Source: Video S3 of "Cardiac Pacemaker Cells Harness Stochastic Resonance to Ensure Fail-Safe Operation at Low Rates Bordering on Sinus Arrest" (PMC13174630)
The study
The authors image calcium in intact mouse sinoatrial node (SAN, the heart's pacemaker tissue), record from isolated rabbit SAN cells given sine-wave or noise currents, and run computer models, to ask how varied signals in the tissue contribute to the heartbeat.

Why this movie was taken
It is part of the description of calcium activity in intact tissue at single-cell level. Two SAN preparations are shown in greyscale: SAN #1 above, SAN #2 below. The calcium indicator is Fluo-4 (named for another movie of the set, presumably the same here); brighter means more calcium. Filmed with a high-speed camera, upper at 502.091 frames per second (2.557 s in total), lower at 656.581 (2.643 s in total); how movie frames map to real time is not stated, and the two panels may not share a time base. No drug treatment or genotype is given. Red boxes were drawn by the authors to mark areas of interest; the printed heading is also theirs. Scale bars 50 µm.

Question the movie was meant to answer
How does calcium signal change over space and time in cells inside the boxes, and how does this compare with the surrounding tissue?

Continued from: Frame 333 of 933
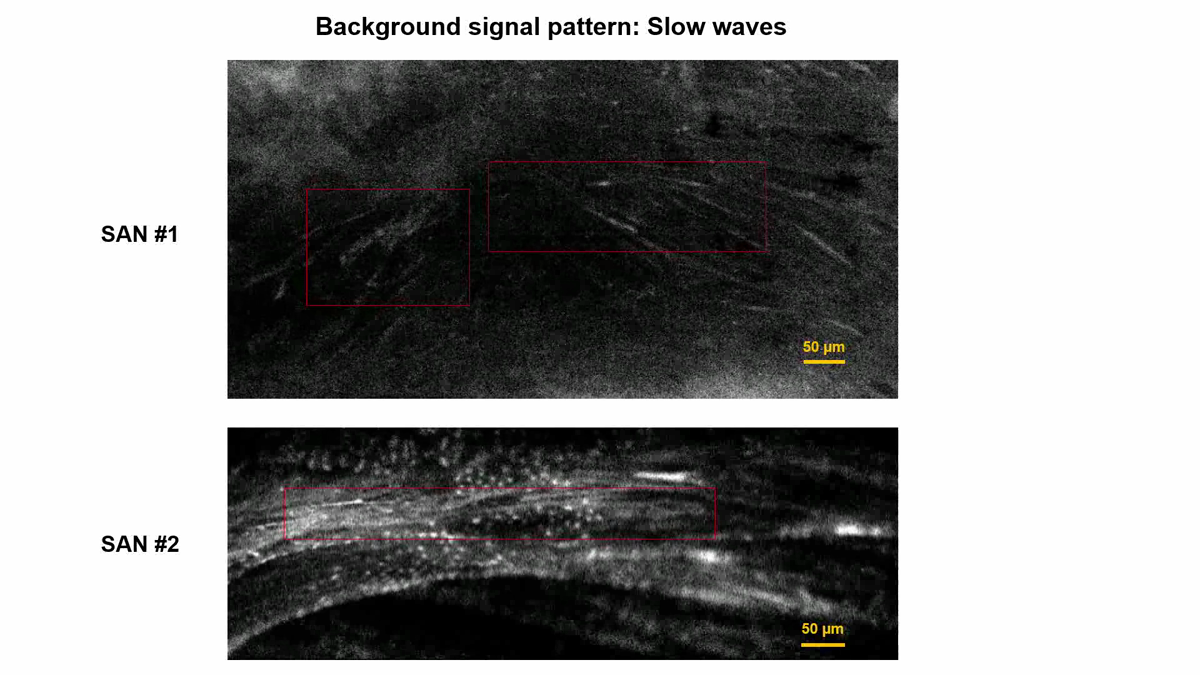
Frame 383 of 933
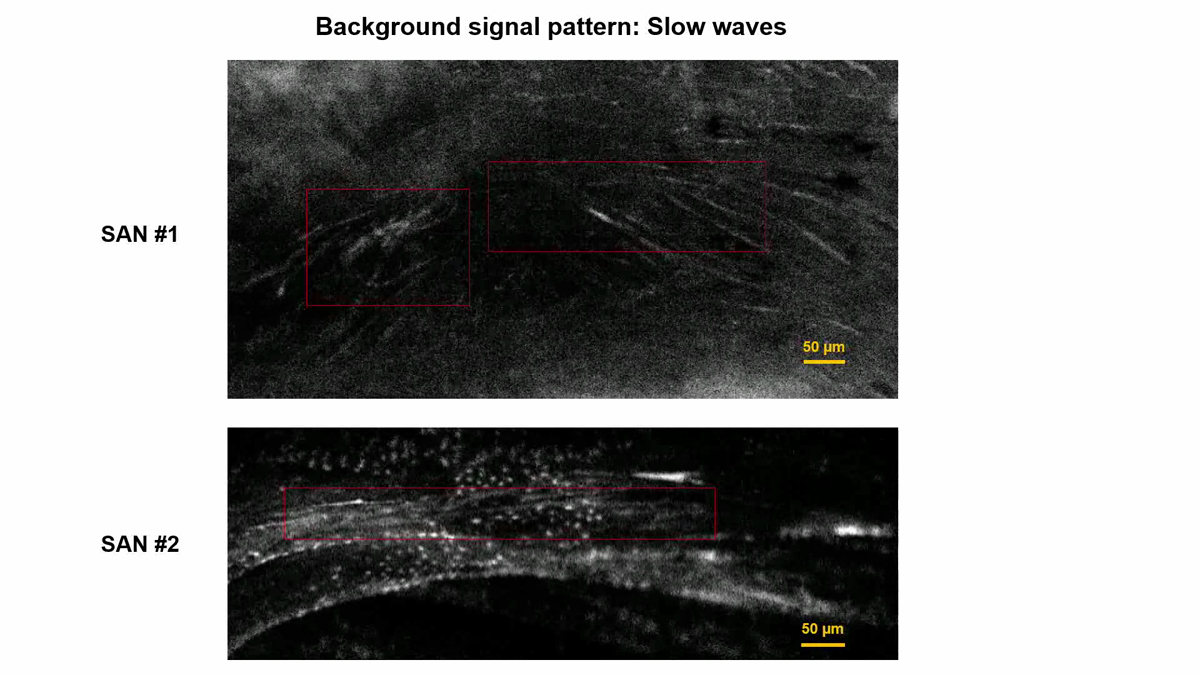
Both nodes fire on, and the brightest slow wave so far crosses a long cell in SAN #1's right box. SAN #1 peaks at frames 349 and 375, SAN #2 at about 335 and 365; both pass through complete cycles. The bright segment in that long cell is near its middle at 341–345 and has moved toward the cell's upper end by 369–383, at about 0.6 µm per frame and through both beats. Its signal at the front far exceeds that of the beat in the same cell, so release here is probably a nearly full local discharge of the store, while the beat adds little.

The upper cell where two waves merged has faded by about 345. In the left box, the oblique lower cell starts a third wave near 341, about 150 frames after its second, and another front sets out along the main bundle of cells at about 350. Lower down, a short segment glows in place at 361–364, as it did at 63–70 and 221–227.

Cells below the box again clear first. SAN #2 shows its usual rise and decline, with only weak shifting segments in the box.

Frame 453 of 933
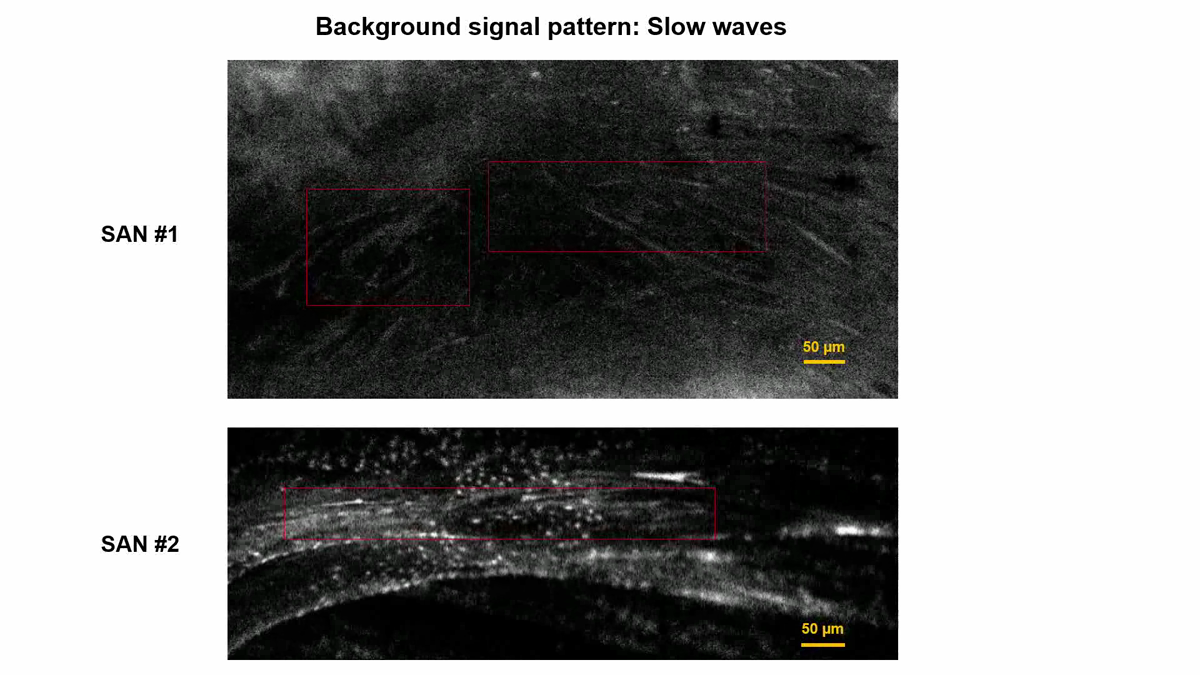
Both nodes beat on while waves run through several boxed cells at once. SAN #1 peaks at frames 403 and 429, SAN #2 at 397 and 425.

In SAN #1's right box, the bright wave in the long cell reaches its upper end and fades by about 439, after some 50 µm. In the left box, one front runs up the main bundle and another down it, leaving from nearby starting points, while the oblique lower cell's third wave nears its lower tip. Outside the boxes, a cell right of the right box carries a short wave of its own at 381–447. The thin streak below the left box lights at 393 and 453, so its reappearance at 453 is its own slower rhythm, alongside the start of the next beat.

In SAN #2's box, a wave crosses the curved strand at 395–465, about 200 frames after its last. Just below the persistently bright strand, a site lights near 430 and sends fronts both ways along its strand by 449. The site fired in the same way near 187, so it probably is a preferred point of ryanodine receptor release that needs many beats to recharge.

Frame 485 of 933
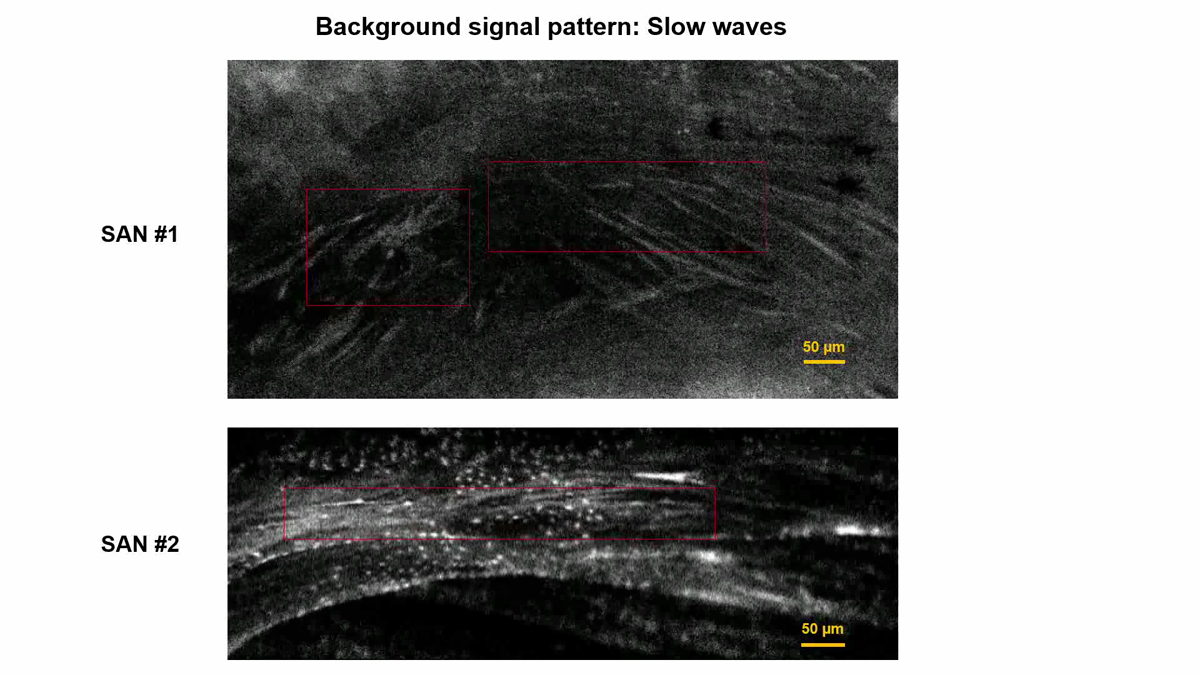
Both nodes complete another coupled beat and start the next, while waves spread apart in SAN #2's box. SAN #1 peaks at frames 457 and 485; SAN #2 is bright at 457, low by 477 and rising again at 485.

Near the far end of SAN #2's box, two fronts move away from a common stretch of strand, one in each direction, clearly separated by 479. The same stretch sent out two fronts early in the movie, so this site, too, refills and fires again. Closer to the persistently bright strand, a short streak just beyond it appears by about 465 and is clearest at 474–480. It is the front of a wave that moves steadily away from that strand, while the pair of fronts below the strand fades out by 485.

In SAN #1's left box, the upper streak carries a second slow wave, and a bright segment in the main bundle slides about 18 µm and shrinks to a spot by 480. The right box's upper cell lights at its ends again from about 467. Cells below the left box again lose their calcium first, which fits faster clearance there.

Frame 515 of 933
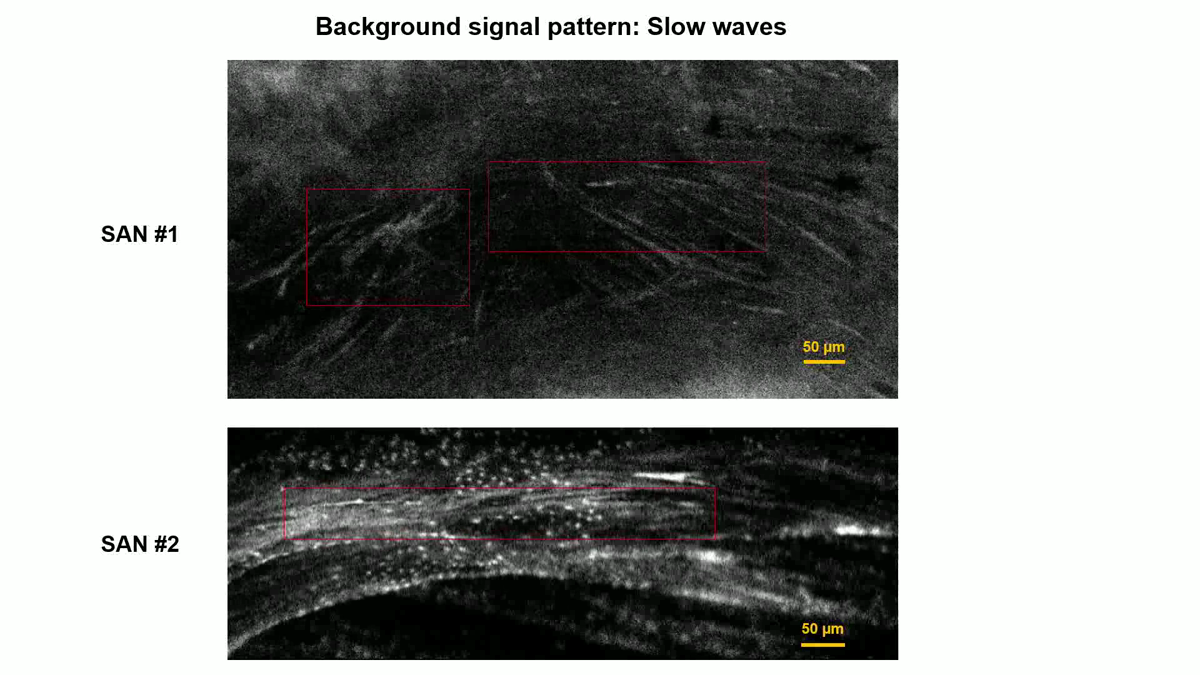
Both nodes relax and fire another coupled beat, while waves already under way continue. SAN #1 is low at frames 500–507 and peaks at 511; SAN #2 dims from 490 and fires by 515.

In SAN #1's right box, the upper cell's two fronts approach each other at 495–505 and remain bright as the beat passes. This is its third such sequence, again about 200 frames after the last, so the cell runs a slow release cycle of seven to eight beats. In the left box, the upper streak's wave advances to about 511 and then fades. Below that box, the thin streak lights again at about 515, just after the beat.

In SAN #2's box, the short streak seen beyond the persistently bright strand at 474–480 is now farther along at 493–507. It is one wave in transit at about 0.5 µm per frame rather than a site firing twice, and it passed through the 487 beat. The two fronts at the far end keep separating. Waves that cross a beat without stopping suggest that the beat leaves much of these stores unreleased.

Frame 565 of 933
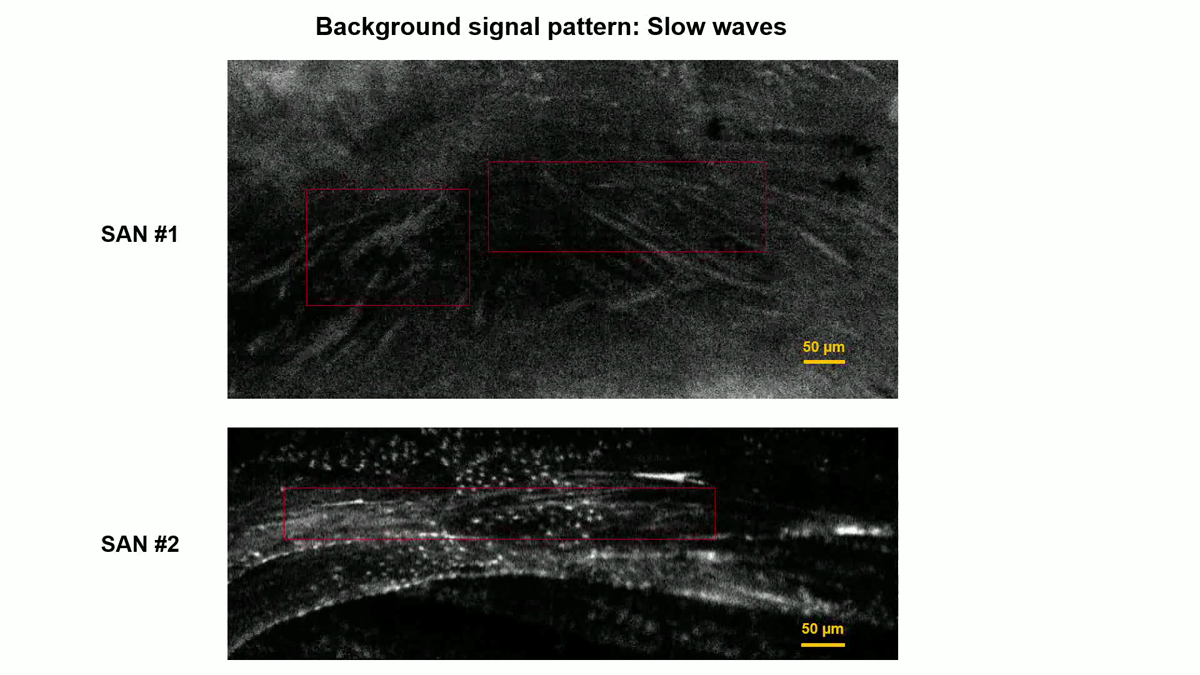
Both nodes keep beating, SAN #1 at frames 511, 539 and 565 and SAN #2 at about 517 and 547, while one set of waves ends and another begins. In SAN #1's right box, the upper cell's two fronts merge near 535 and the patch fades by about 561, although neighbours are then about to fire; calcium is cleared after collision much as before.

In the left box, the oblique lower cell starts its fourth wave near 527. The front lies near the upper end at 541 and past a third of the cell by 565, again crossing a beat. It first started waves near 35, 191 and 341, so its interval varies between about 150 and 185 frames and is not a fixed number of beats. A short segment just outside that box's edge also glows at about 541–561.

In SAN #2's box, the rightward front at the far end reaches the end of its strand and fades by about 560, and its leftward partner has faded earlier, near 530. Both cross a beat on the way. Cells below SAN #1's left box again clear before the cells inside it.

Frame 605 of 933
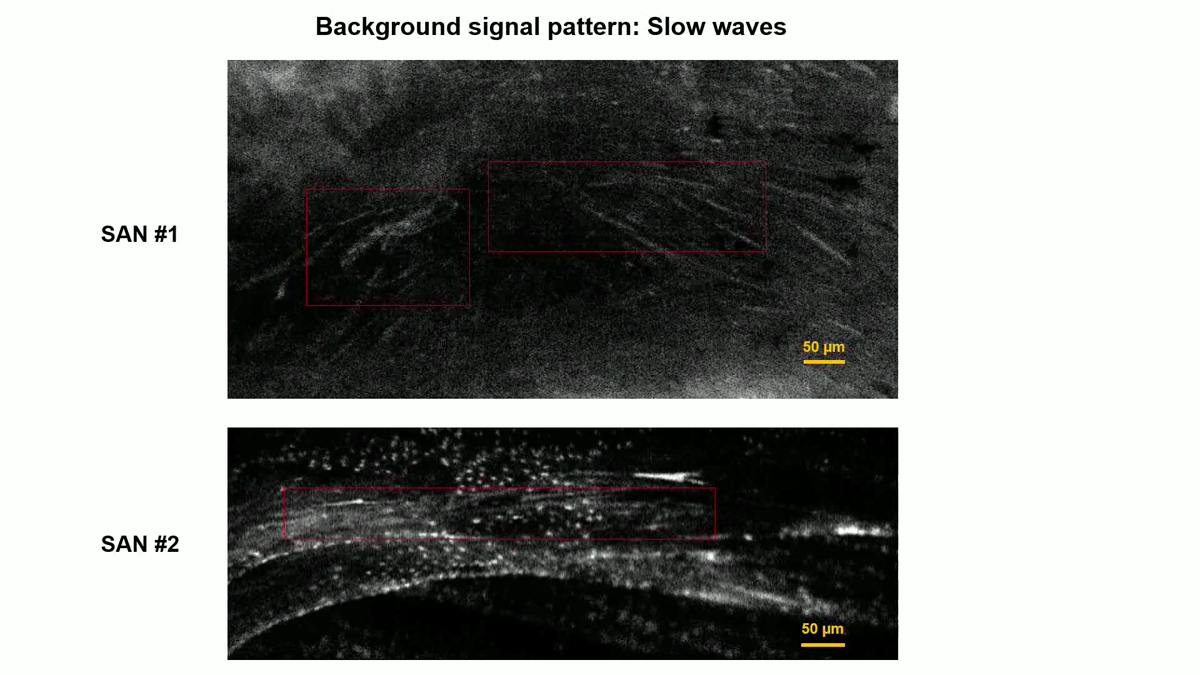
Both nodes fire another coupled beat, SAN #1 peaking at frame 595 and SAN #2 at 579, and SAN #1's left box carries two waves through it. In the oblique lower cell, the front moves about 20 µm toward the lower tip between 565 and 605. The segment bright at 575–586 is this front in passing, and it weakens after the beat because it has nearly reached the end of the cell. In the main bundle above it, another front advances about 25 µm. Neither is reset at 595.

Cells below the left box again clear before those inside.

Outside the box, well below it, the thin streak lights at 575–579 and fades by 586, as it did near 229, 285, 343, 393, 453 and 515. It lights roughly every two beats but drifts through their phase, so it follows its own release rhythm rather than missing alternate beats. Its signal appears along most of the visible segment at once, brightest at one end, with no resolvable travel. Just above the right box, long unboxed cells also begin waves.

SAN #2 declines through 605 with only faint shifting segments in its box.

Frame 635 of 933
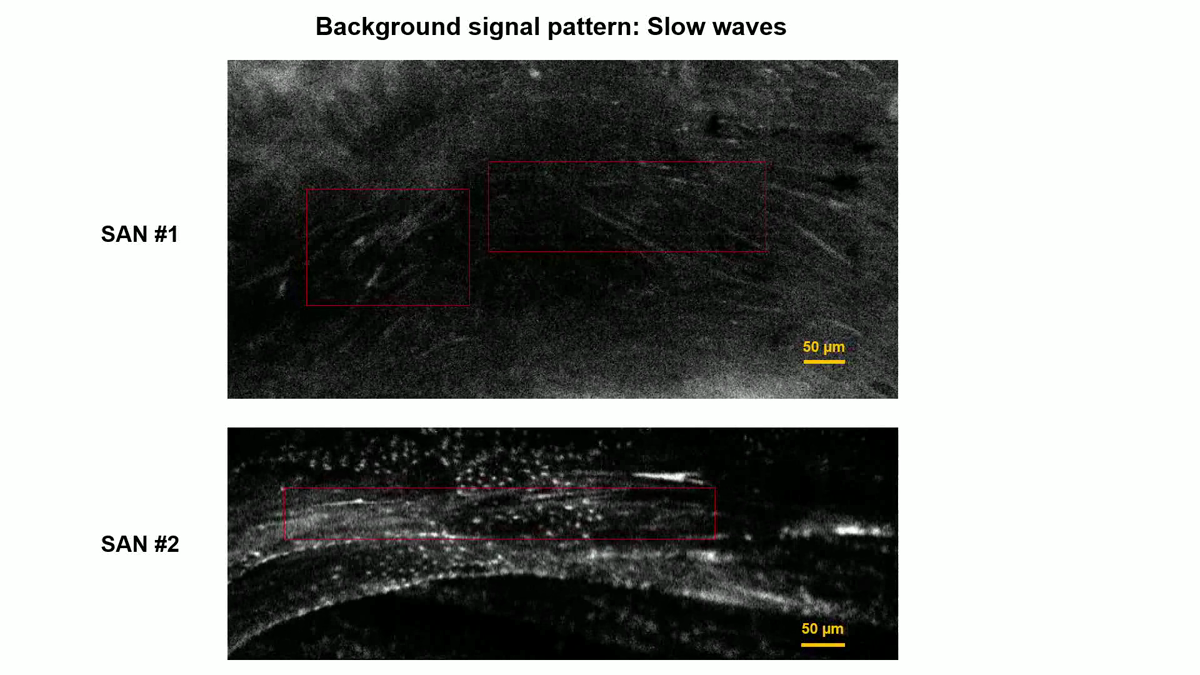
Both nodes fire another coupled beat, SAN #2 at frame 609 and SAN #1 at 621, about 26 frames after its last. A short segment low in SAN #1's left box is bright with its neighbours and then outlasts them, still glowing at 630–635. It glowed in the same place at 63–70, 221–227, 361–364 and 495, so it repeats about every 140 frames. It is not the cell whose wave passed at 575–586, which lies beside it and has finished. This segment probably releases extra calcium soon after certain beats, once its stores have refilled.

The short upright cell just outside that box's lower corner brightens with the beat at 620–625 and fades by 630, keeping to the shared rhythm.

Several waves are starting outside the boxes, in long cells right of and above the right box, and one continues within it. They are spread over neighbouring cells without a common start, so each cell seems to keep its own time.

In SAN #2's box, the curved strand begins another wave near 615, about 215 frames after its last, and a nearby strand lights from about 609.

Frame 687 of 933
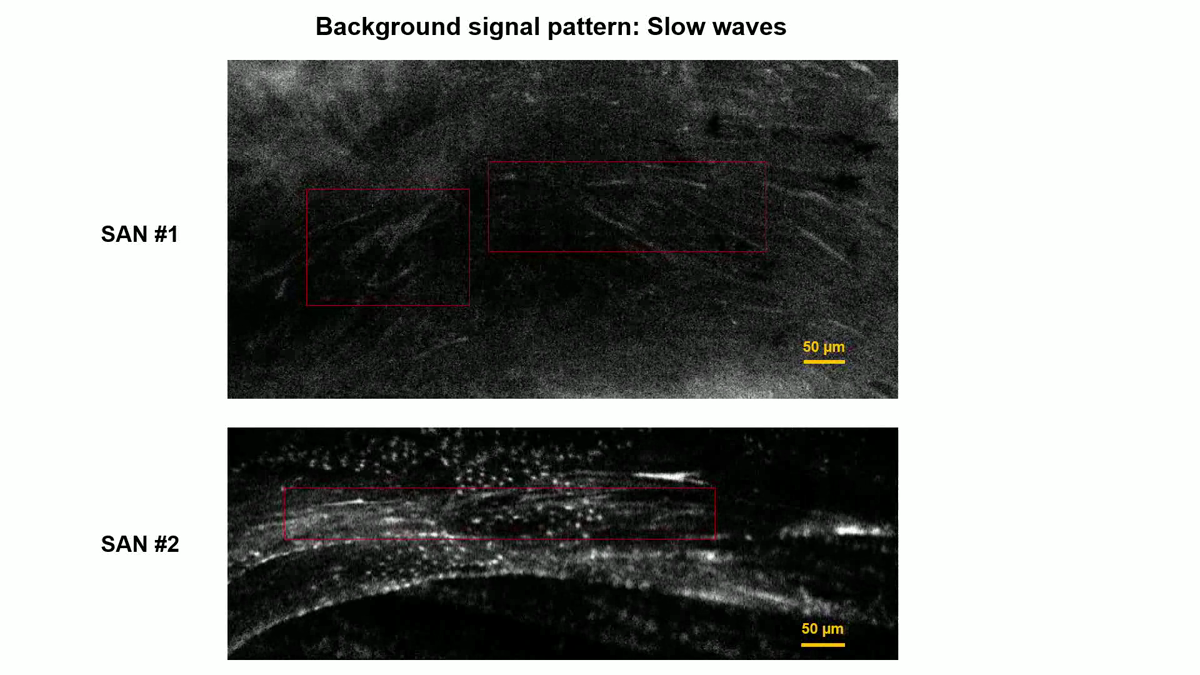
Both nodes keep their beat, SAN #1 at frames 649 and 675 and SAN #2 at 639 and 669, and a boxed SAN #1 cell repeats its long wave. At the left edge of the right box, the cell dark since about 285 lights at the same end near 655, and the front has moved some 30 µm by 687. Its interval is about 470 frames, far longer than that of other wave cells, so refilling or triggering differs widely between neighbours. Outside the boxes, a cell right of the right box carries a wave for more than 40 µm.

Well below the left box, the thin streak is hardly visible at 679, emerges at 683 and is clearer at 687 while its neighbours lose calcium. Slow clearance cannot explain a late rise, so it is another turn of that streak's own release rhythm, now near frame 55 since its previous lighting at 635.

In SAN #2's box, the front on the curved strand travels leftward from about 615 to 683, passing through beats at 639 and 669. A parallel strand nearer the persistent one lights at about 650 and spreads both ways. Whether such waves help to trigger beats cannot be told here.

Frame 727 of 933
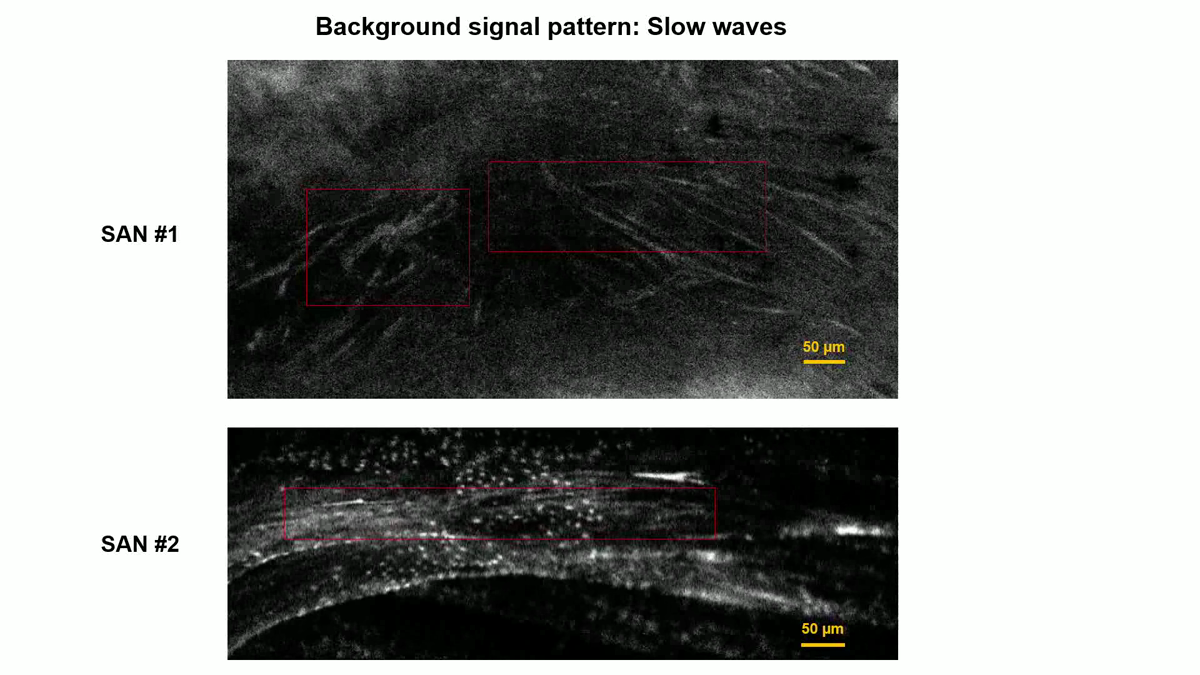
In SAN #2, calcium waves arise in two neighbouring strands while the bundle fires near frame 701 and again from about 729. One strand's bright segment, alight since about 650, drifts leftward and fades by about 725. Beside it, just below the persistently bright strand, a separate site lights near 703 and sends fronts in both directions by 727. This site began the same double wave near 187 and 430, so it fires about every 250–270 frames, roughly eight to nine beats. The two strands' signals overlap in time but follow separate paths; whether one triggers the other is not shown.

SAN #1's recording starts again at frame 691: its panel jumps from late diastole back to the image of frame 1 and then repeats the opening frames. Its beats at 695 and 723, its lingering segments in the left box, and the thin streak below it at 716–719 are the earlier events of about 5, 33 and 29 shown again. They add no new evidence that the streak recharges; the evidence is its repeated lighting during the first run.

